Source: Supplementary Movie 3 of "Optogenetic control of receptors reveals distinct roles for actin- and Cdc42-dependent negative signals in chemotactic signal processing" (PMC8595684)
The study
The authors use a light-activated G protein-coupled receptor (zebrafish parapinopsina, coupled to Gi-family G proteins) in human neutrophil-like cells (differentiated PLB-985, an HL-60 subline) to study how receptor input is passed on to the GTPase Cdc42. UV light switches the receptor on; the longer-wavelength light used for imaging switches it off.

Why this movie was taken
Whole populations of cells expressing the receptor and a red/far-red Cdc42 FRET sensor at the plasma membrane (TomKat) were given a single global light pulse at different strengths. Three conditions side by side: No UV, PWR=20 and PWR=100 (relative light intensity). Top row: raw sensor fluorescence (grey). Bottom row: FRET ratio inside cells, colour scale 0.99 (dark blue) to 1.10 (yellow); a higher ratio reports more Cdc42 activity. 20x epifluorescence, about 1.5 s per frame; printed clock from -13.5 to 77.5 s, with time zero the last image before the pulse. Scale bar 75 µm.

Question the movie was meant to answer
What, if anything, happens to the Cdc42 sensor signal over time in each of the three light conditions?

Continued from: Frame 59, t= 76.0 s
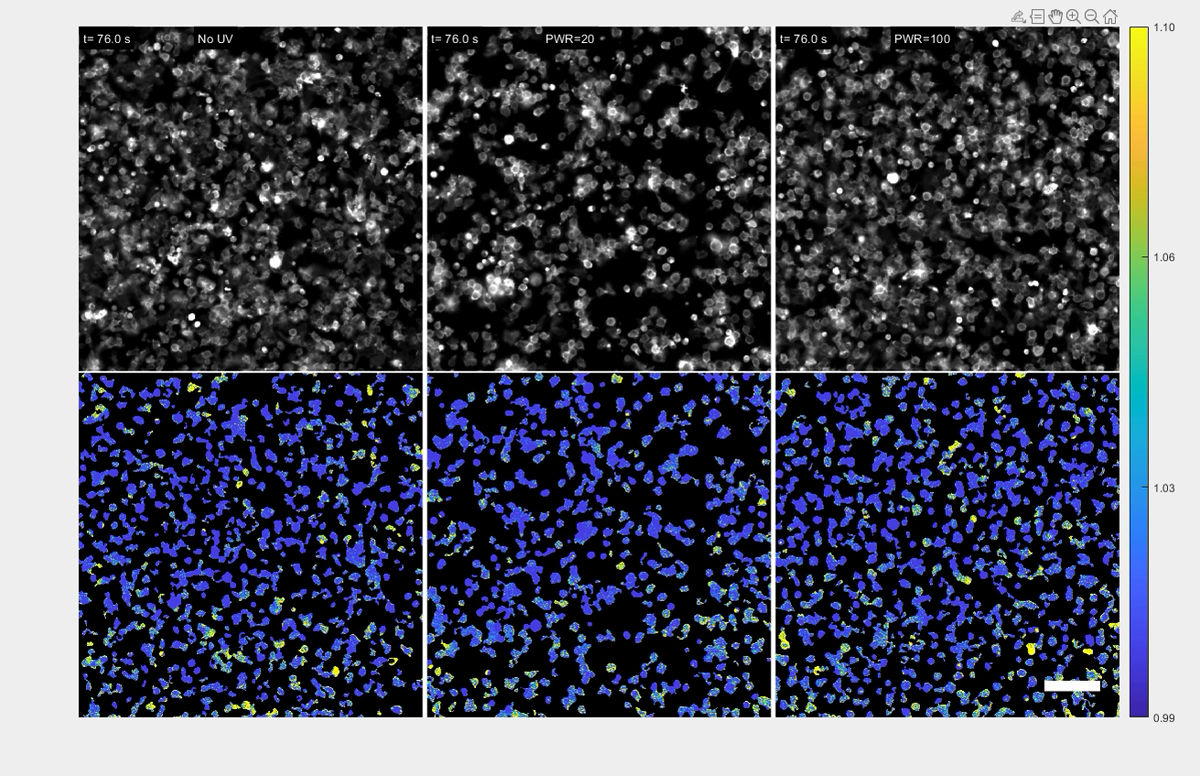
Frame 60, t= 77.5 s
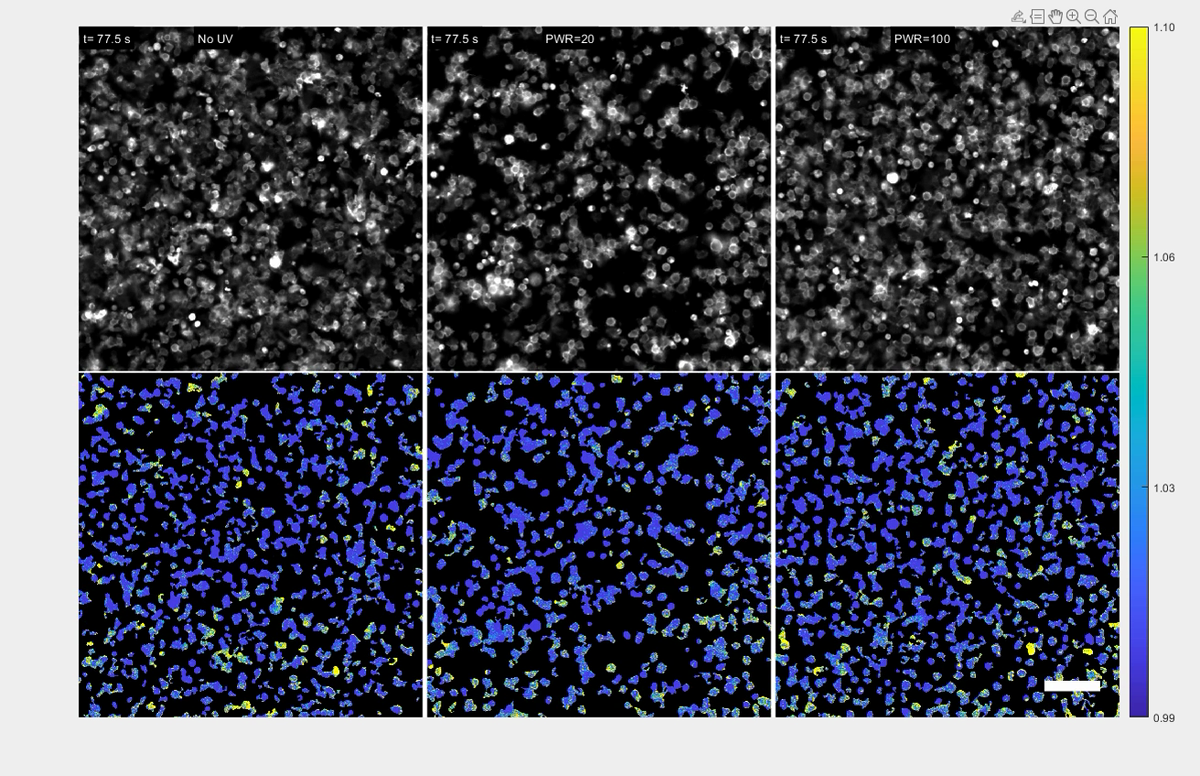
Cdc42 does not change detectably in this last image, 1.5 s after the previous one. Most cells in all three populations keep low ratios, the pulsed populations still average slightly under their pre-pulse level, and the small shifts in individual cells go in both directions, as outline changes and weak sensor signal would produce.

The movie therefore ends without a late response to either pulse and without full recovery from the shallow dip, which is consistent with cleared receptor input and an inhibitory effect that has not fully reversed. The single pulse leaves open whether these cells would now respond as strongly to a second one.

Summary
Parapinopsina lets light stand in for attractant. The active receptor releases Gβγ from Gi, Gβγ and its effectors probably drive exchange factors that load Cdc42 with GTP, and GAPs return Cdc42 to its GDP form. Before the pulse Cdc42 is low and steady in all three populations while the cells constantly reshape. After it, mean ratios in PWR=20 and PWR=100 cells rise by 4.0 s, peak at about 8.5 s and halve in roughly 5 s. They cross baseline at about 26 s (PWR=20) and 32 s (PWR=100), then settle about 0.002 below it, with little recovery by 77.5 s. While Cdc42 is high, adherent cells nearly stop reshaping, and for longer after the stronger pulse. Cdc42 follows a brief input without latching on. Imaging light also shuts the receptor off, so the fall may reflect lost input, negative feedback or both; the undershoot favours some inhibition that outlasts the input.

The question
Both pulsed populations show one transient Cdc42 rise (about 0.027 at PWR=20, 0.030 at PWR=100) followed by a shallow, lasting undershoot. No UV cells show no response of that size, only a bump of about 0.004 at the same time, perhaps from stray light or from the 4 s pause in imaging light. The No UV cells of Supplementary Movie 1 lack that bump. The movie answers the time course clearly. It answers dose dependence partly: the stronger pulse gives a peak about 15% higher and a return about 5 s later, but there is one field per dose, the fields differ in density and baseline, and the scale saturates in bright cells. A fivefold stronger pulse thus gives far less than a fivefold response, so the receptor, a downstream step or the display may be near its limit. The movie does not establish why activity falls.

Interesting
1. Cdc42 undershoots after both pulses while No UV cells end slightly above baseline; confidence is moderate to high that it is real. In Supplementary Movie 1 cells with the full system also dip below baseline after repeated UV, whereas cells given UV without retinal drift down much less, so UV alone is an unlikely cause. Their Cdc42 also falls by about half while pulses continue, which fits negative feedback or loss of receptor. Second pulses at varied delays, with GAP or actin inhibition, would test this.

2. Adherent cells nearly freeze at about 8.5 to 13 s and recover by about 16 to 17 s (PWR=20) or 20 s (PWR=100). I am confident of the arrest, not its cause: uniform activation of the edge, contractility and membrane tension are all possible. Actin and myosin reporters, Cdc42-knockout cells and a UV-without-retinal control at the same frame rate would separate these.

3. About one in five outlined cells or cell groups in the pulsed fields does not respond. They are mostly small, round and bright in sensor, so dim sensor is an unlikely reason; low receptor, poor differentiation or ill health could explain them. Tagged receptor, differentiation and viability markers would distinguish these.

